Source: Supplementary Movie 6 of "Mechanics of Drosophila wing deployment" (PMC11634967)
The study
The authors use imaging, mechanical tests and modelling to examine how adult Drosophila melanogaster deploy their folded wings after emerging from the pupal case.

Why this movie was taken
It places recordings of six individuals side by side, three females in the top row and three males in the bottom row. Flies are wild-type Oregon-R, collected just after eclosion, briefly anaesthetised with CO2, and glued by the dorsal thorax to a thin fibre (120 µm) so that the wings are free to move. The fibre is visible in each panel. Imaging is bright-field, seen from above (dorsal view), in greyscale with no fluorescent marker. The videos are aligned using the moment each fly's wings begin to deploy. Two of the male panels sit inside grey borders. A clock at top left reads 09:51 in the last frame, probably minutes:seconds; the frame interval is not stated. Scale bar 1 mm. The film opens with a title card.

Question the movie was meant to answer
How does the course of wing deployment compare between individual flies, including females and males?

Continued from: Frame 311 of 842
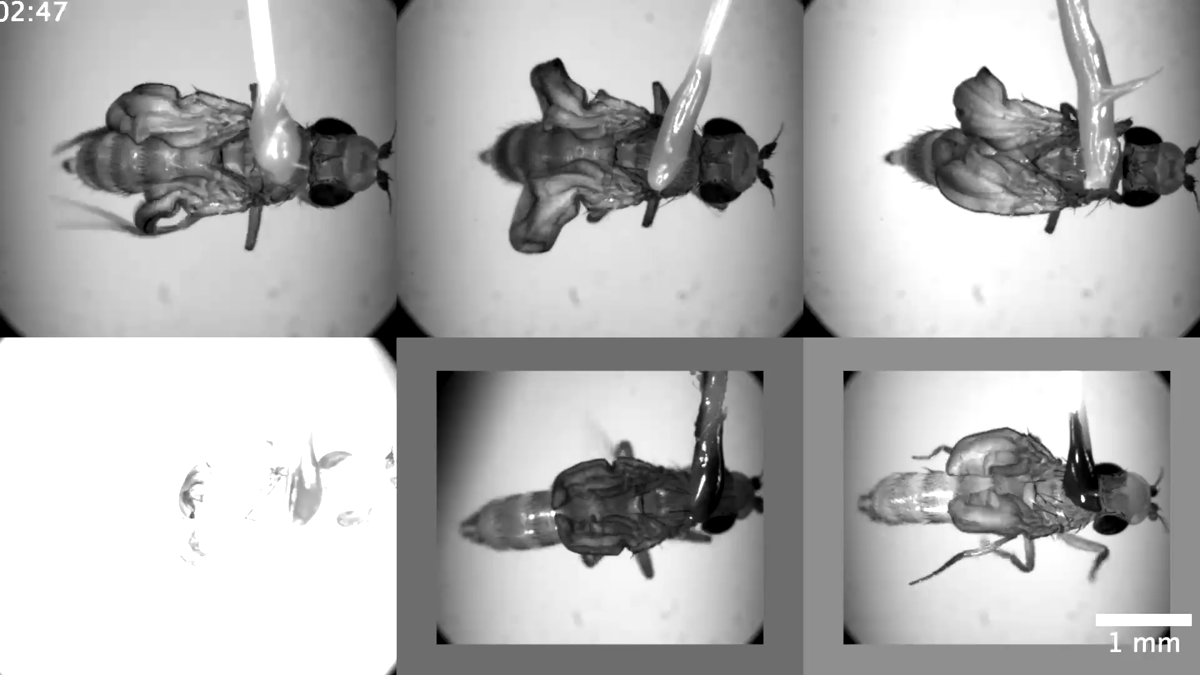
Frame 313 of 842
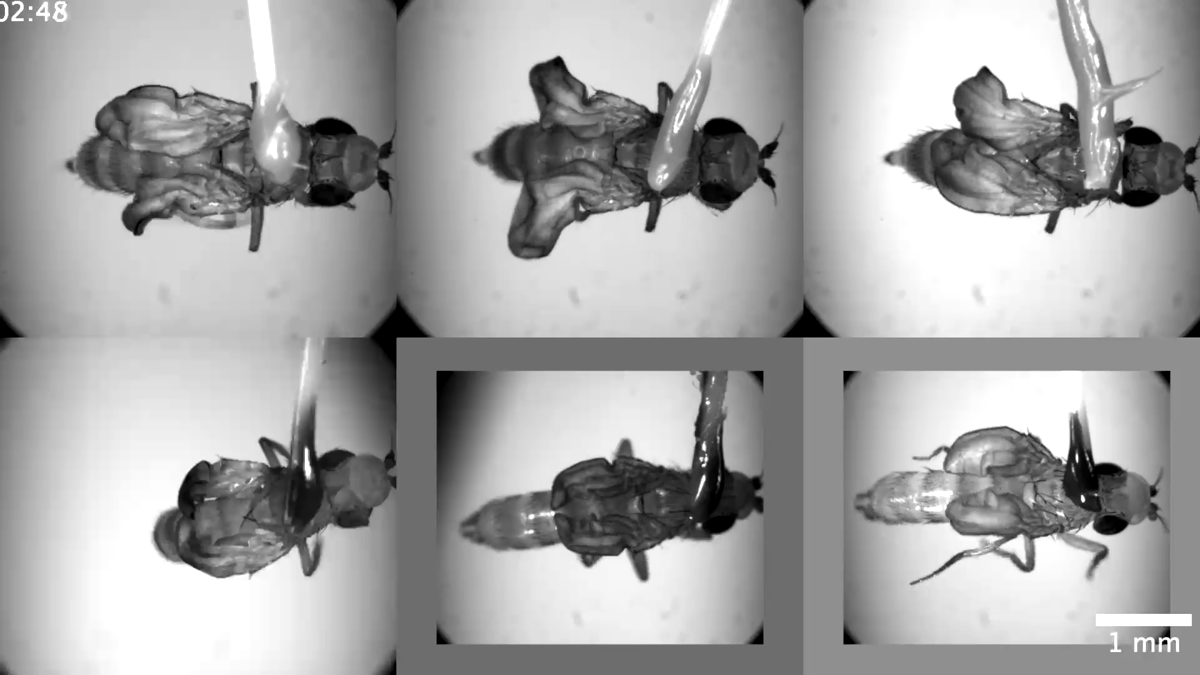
The first female's right wing begins to follow her left: its base broadens and pales, but its end stays tightly curled, so the main fold on that side still holds. The hind leg that had looped round it now sweeps forward. This fits a local restraint by the leg, although a final push from it could also have loosened the base, and the remaining curl suggests that the fold itself resists. Her left wing extends farther rearward at the same time, so haemolymph is probably still filling both wings, with the lag set by local resistance.

The first male is readable again as his exposure recovers. His right pad now has a smooth, rounded outline, while the left still ends in a dark, thick bend where layers probably remain stacked. He may therefore have begun to loosen while hidden, but when this happened cannot be known. His short visible abdomen could mean contraction or downward bending.

The other four flies barely change within this second, and the middle male stays the most tightly creased.

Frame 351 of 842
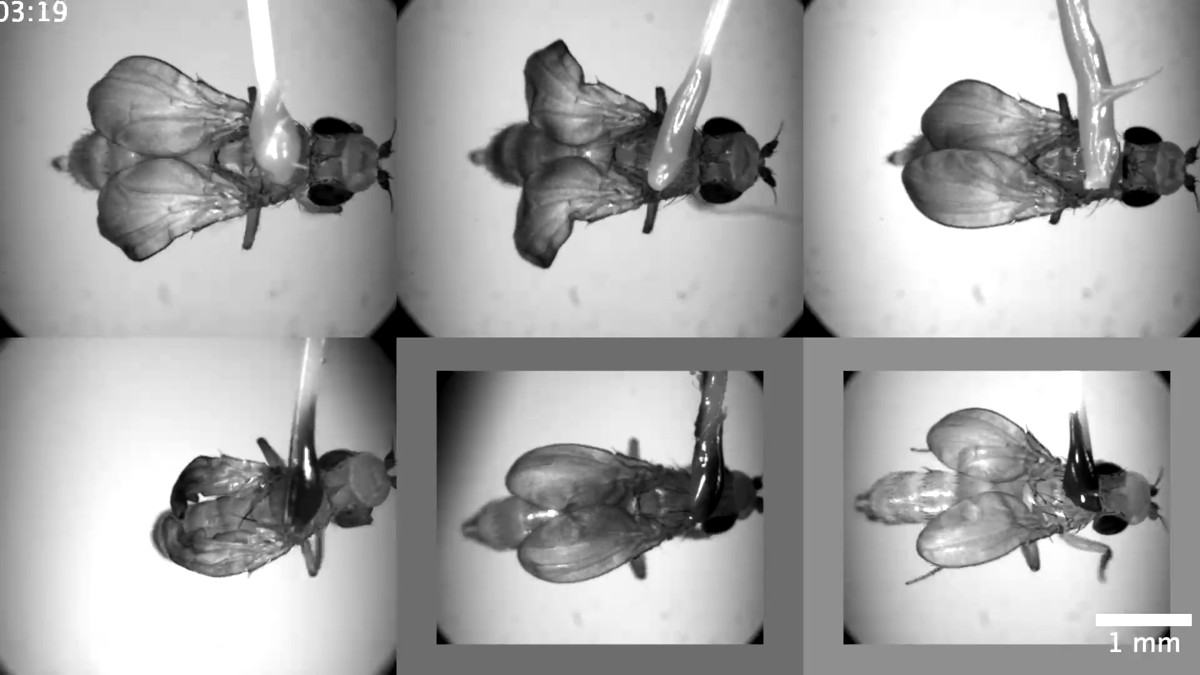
Haemolymph pressure is now probably opening most of the wings, as large folds give way and the blades begin to spread. The middle male, the most creased at 02:48, starts to widen both wings at about 02:51 and by 03:19 has paired oval blades reaching roughly half a millimetre farther back. His abdominal tip stays almost in place, so this is real wing lengthening. It starts abruptly, with a leg moving beside one wing, but then proceeds gradually and evenly for nearly 30 seconds, as slow filling from a shared source would.

The third female's left wing swings back to match her right at 02:51, with a leg beside it, and both smooth out; the third male's wings also lengthen. The first female's right wing is still curled at 03:04. By 03:07 it has opened, and the left loses its last folds over the same seconds, leaving nearly matched blades with veins visible.

The middle female's wings broaden near the base but keep bent ends, and the first male's stay creased. Each sex thus has a laggard, favouring individual differences over sex.

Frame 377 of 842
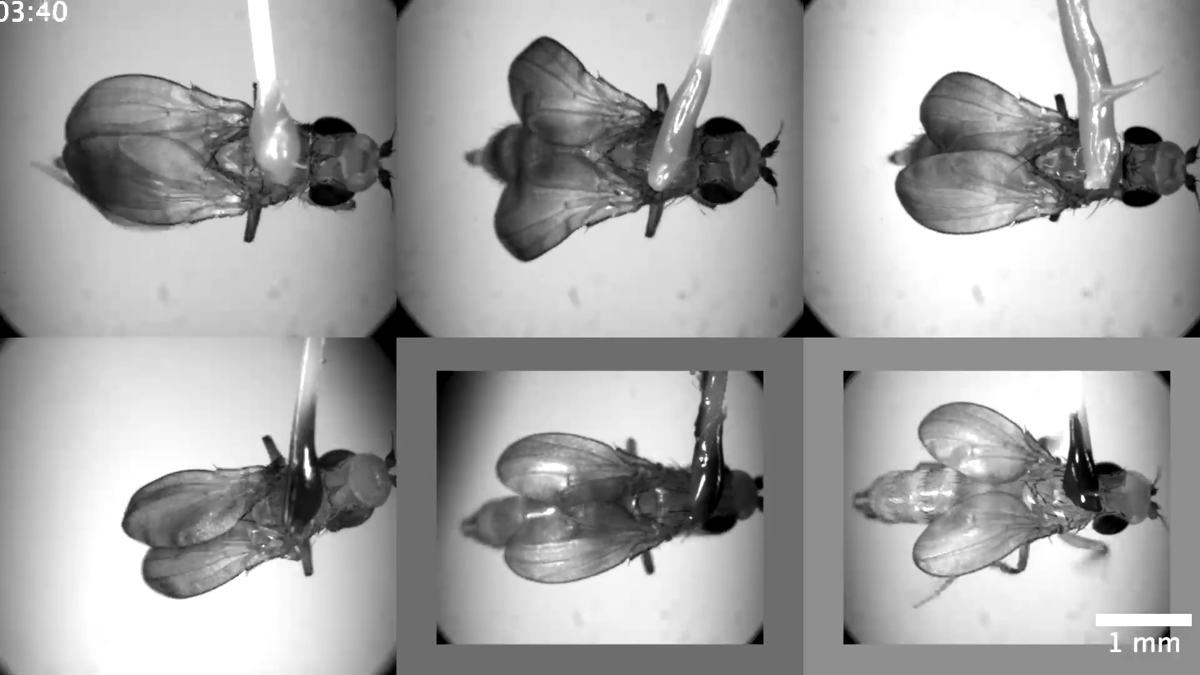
Haemolymph pressure has probably now overcome the large folds in the first male, the last tightly creased fly. His pads stay crumpled until 03:30, though slowly broadening; the right blade then springs rearward by 03:33 while the left still ends in a dark bend, and by about 03:36 both are long and smooth. Tips of both hind legs project behind the wings at 03:31, and legs move again as the left blade opens. The legs may therefore have released each fold, with pressure keeping the blades open afterwards. His sudden release differs from the middle male's gradual spread.

The middle female also opens gradually: her bent ends turn rearward symmetrically over about 20 seconds, leaving broad, flared blades. The wings already smoothed, in the third female and the other two males, lengthen only slightly, suggesting slower stretching after fold release.

The first female's wings lengthen, then close over her abdomen by 03:40 as a hind leg reaches behind them, so their narrower spread is posture. Both laggards have largely caught up, again giving no clear sex difference.

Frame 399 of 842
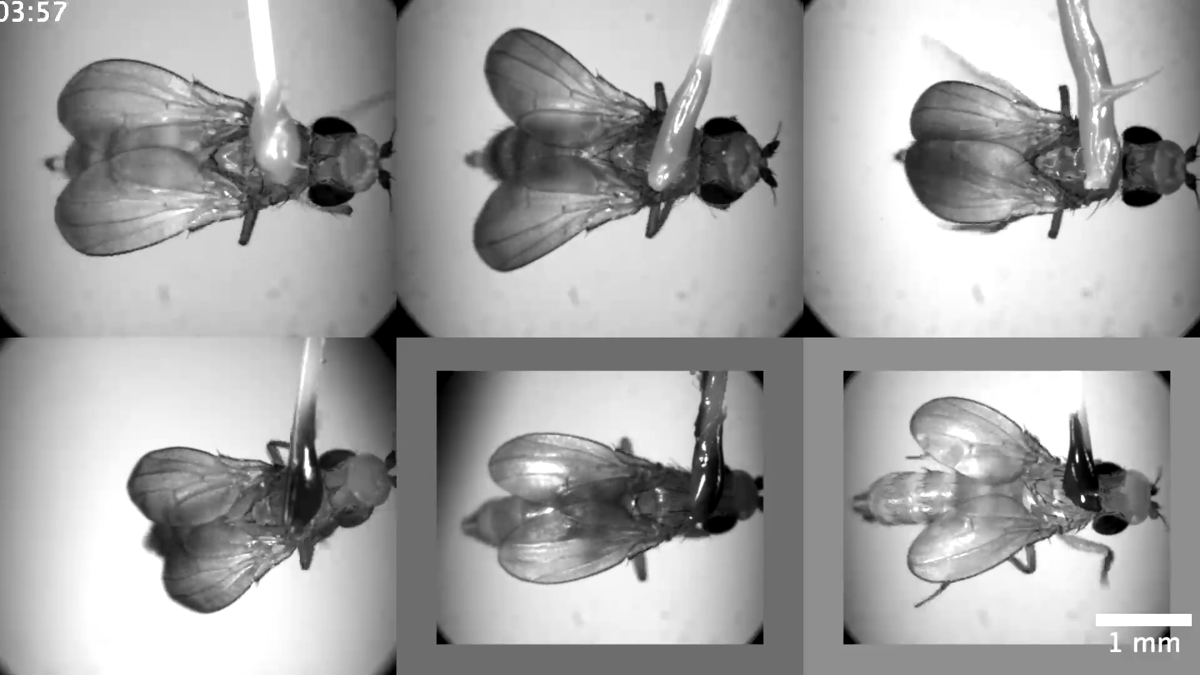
The wings are now probably in a slower stretching phase, with haemolymph pressure enlarging blades whose main folds have already opened. The middle and third males' wings each gain only about 0.1 mm behind abdominal tips that barely move, while left and right stay matched. The middle female, still finishing her unfolding, gains more: both blunt, flared ends round out and extend by roughly 0.2 mm over these 17 seconds, without a sudden jump.

The first female's wings reopen by 03:43, confirming that their closure was posture, and her veins now stand out across broad blades. One blade rolls and blurs at 03:52 but is flat again by 03:54, probably after a leg push, which shows that the unfolded wing is still soft and flexible. The third female's wings close over her abdomen at 03:57 as legs sweep beside them, so their apparent shortening is not collapse. The first male's abdomen shifts between his wings as they splay, making his growth hard to judge.

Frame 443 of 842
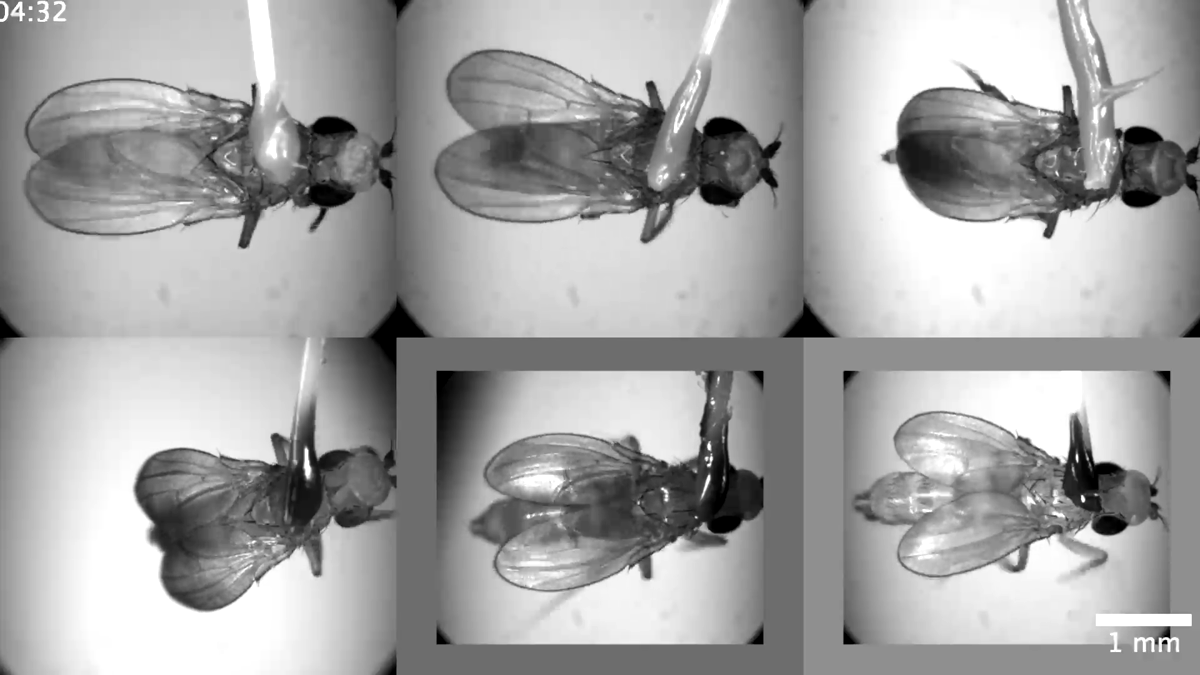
Haemolymph pressure is probably still stretching the blades, but individuals now differ in pace. The first two females gain most: over 35 seconds, measured from the hinge, the first's wings lengthen by about 0.3 mm and the middle's by about 0.4 mm, so the change is more than a swing of posture. The middle female's flared, blunt ends become rounded, elongated blades. She spreads them steadily until about 04:21, then folds the right wing across her abdomen by 04:32. Her abdomen shows clearly through it, as expected once stacked folds have opened into a thin blade. Both these females' heads bulge strongly between the eyes, a sign that pressure is probably still high.

The middle and third males and the third female each gain only about 0.1 mm, the third male as his wings draw inward and the third female with hers overlapping. The middle male's wings close by 04:15 as a leg sweeps beside them, then reopen, so that narrowing was posture. The first male's wings stay short and splayed without clear growth. Because the third female lags with the males, the greater extension of the first two females does not establish a sex difference.

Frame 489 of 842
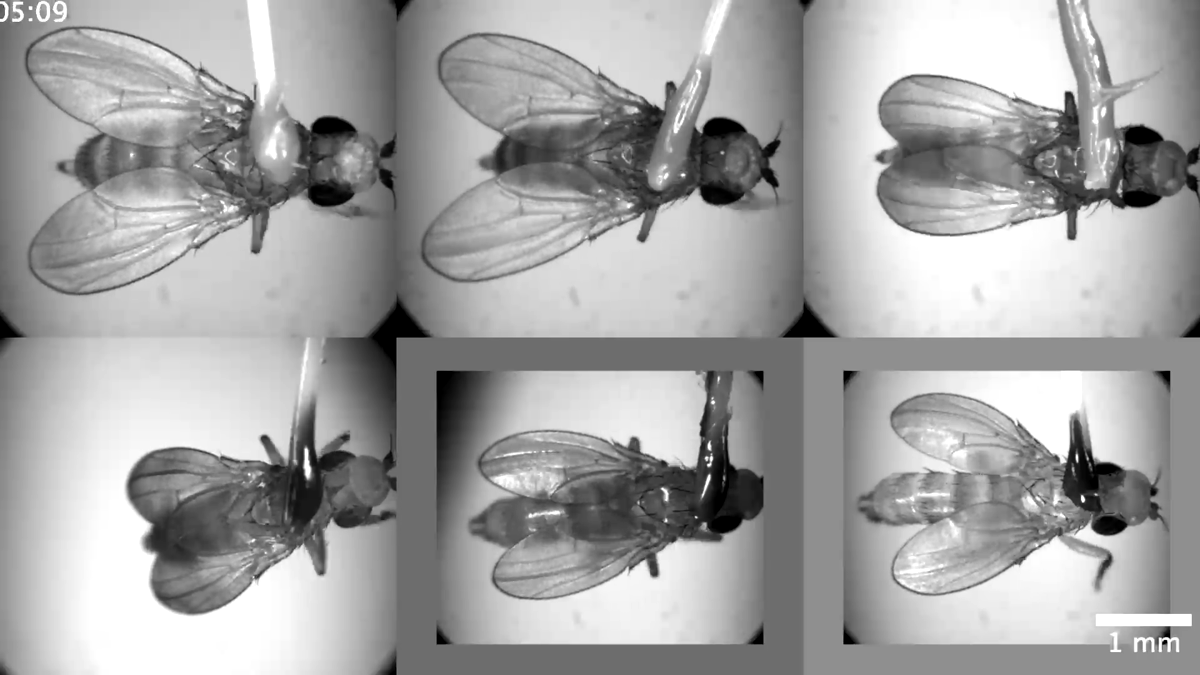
Haemolymph pressure is probably still stretching the blades, with the third female now gaining fastest. Her wings extend about 0.2 mm farther behind an abdominal tip that barely moves, mostly by 04:50, and their blunt ends lengthen and separate as the veins become clearer. Growth on both sides again fits a shared pressure source, and it shows that her earlier lag was a difference in timing, not an early stop.

The first two females now add only about 0.1 to 0.2 mm from hinge to tip, so most of their change is posture. The first spreads her wings off her abdomen by 04:44 and holds them there. The middle female closes hers by 04:44 as legs sweep along both sides, then reopens them by 04:50, so the large blades remain mobile at the hinge.

The males gain roughly 0.1 mm or less, and the first male's wings stay the shortest. The females are ahead for now, but body size and pace cannot yet be separated.

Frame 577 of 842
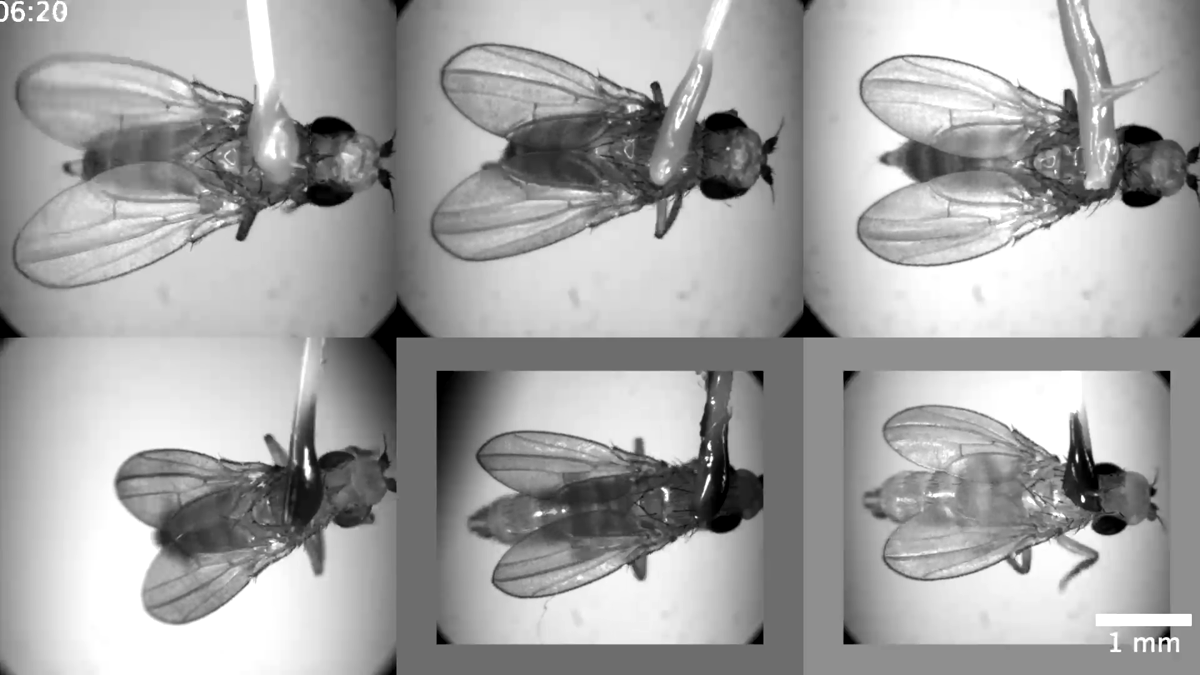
Haemolymph pressure is probably still stretching the blades that opened or grew late, while those that enlarged early approach a plateau. The third female gains most: her wings extend about 0.2 mm farther from hinge to tip, mostly by 05:44 and then more slowly. Her left and right tips keep pace, again fitting a shared pressure source. A hind leg sweeps behind her at 05:32 as the wings close over her abdomen, and they spread off it only by 06:07, after most of the lengthening, so posture does not explain the gain.

The first male, the last to release his folds, now lengthens both wings gradually by about 0.15 to 0.2 mm, nearly as much as the third female, so his earlier lack of growth was a delay. The first female adds at most 0.1 mm. The middle female and other two males show no clear growth, and the third male mainly draws his wings inward. One late gainer in each sex favours individual timing, although the males' wings remain smaller.

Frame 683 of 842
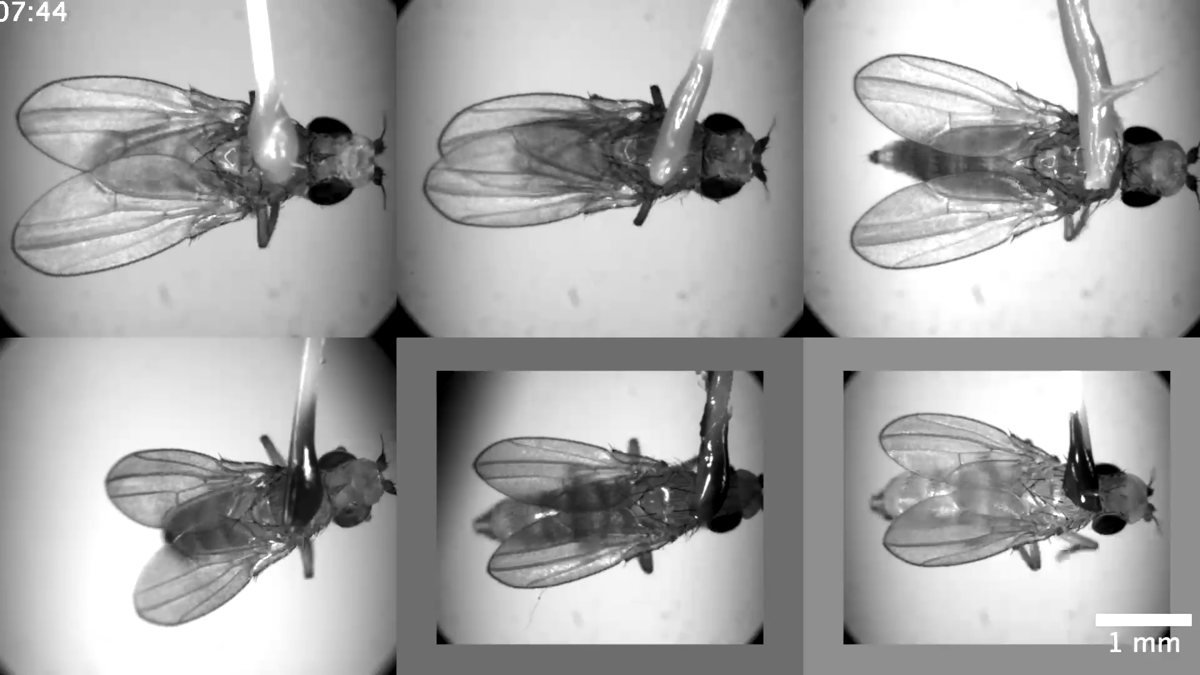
Wing expansion is nearing its plateau in five of the six flies, either because the stretched sheets now resist further enlargement or because pressure is starting to fall. The first male is the exception: both his wings lengthen gradually by about 0.1 mm over 84 seconds while his thorax barely moves. His matched gain fits a shared pressure source and shows late stretching continuing after late fold release. The third female gains slightly less than 0.1 mm per side, and the other two males almost nothing.

The first two females mainly change posture. The middle female draws her wings together over about a minute until they overlap across her abdomen, whose tip withdraws beneath them by about 07:09. Most of this precedes the leg movement seen at 07:30, so hinge muscles or elastic recoil probably contribute. The first female's wings swing closer abruptly at about 07:25 as her abdomen also shortens, before a leg tip appears beside one wing. By 07:44 the middle female's head bulge has clearly shrunk, and the first female's is less full. This fits falling pressure, though near-plateau sizes cannot show whether the cuticle has begun to stiffen or bond.

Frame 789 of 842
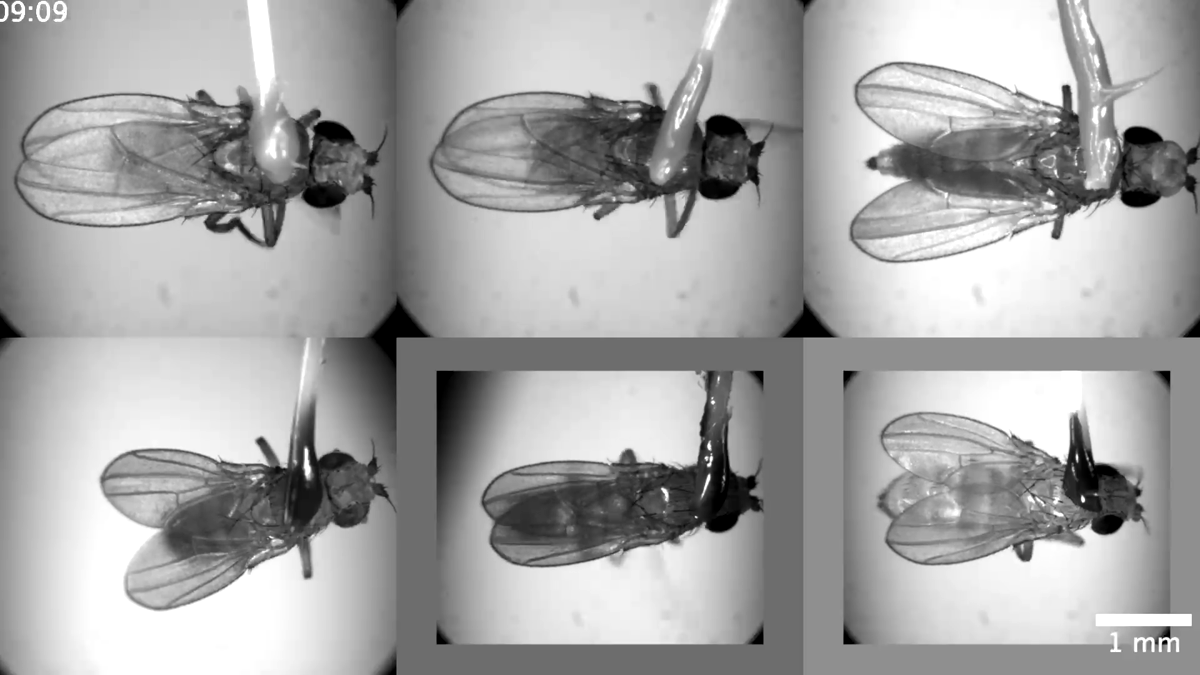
The flies are probably losing the pressure that opened their wings, and expansion has reached its plateau in five of them. In the first female and the first and third males, the bulge at the front of the head shrinks and the antennae move back toward the eyes by roughly 0.1 mm. The ptilinum is known to be held out by haemolymph, so this is the clearest sign of falling pressure. Hinge-to-tip lengths show no clear gain over 85 seconds, except perhaps 0.05 mm in the first male.

The middle male's posture changes most. His abdominal tip, previously behind the wings, moves forward from about 08:34, and by 08:44 the wings have drawn together over it. Relaxation as pressure falls could shorten the abdomen, as could muscle contraction or downward bending; his head is hidden, so these cannot be separated. The closure begins before leg movement becomes obvious, so hinge muscles may contribute.

The first female's wings, apart at 07:44, overlap by 07:48 without a visible leg beside them; legs sweep across them near 08:02, and they stay closed afterwards. Both sexes thus reach the plateau, with the males' blades still smaller; stiffening of the cuticle cannot be seen directly.

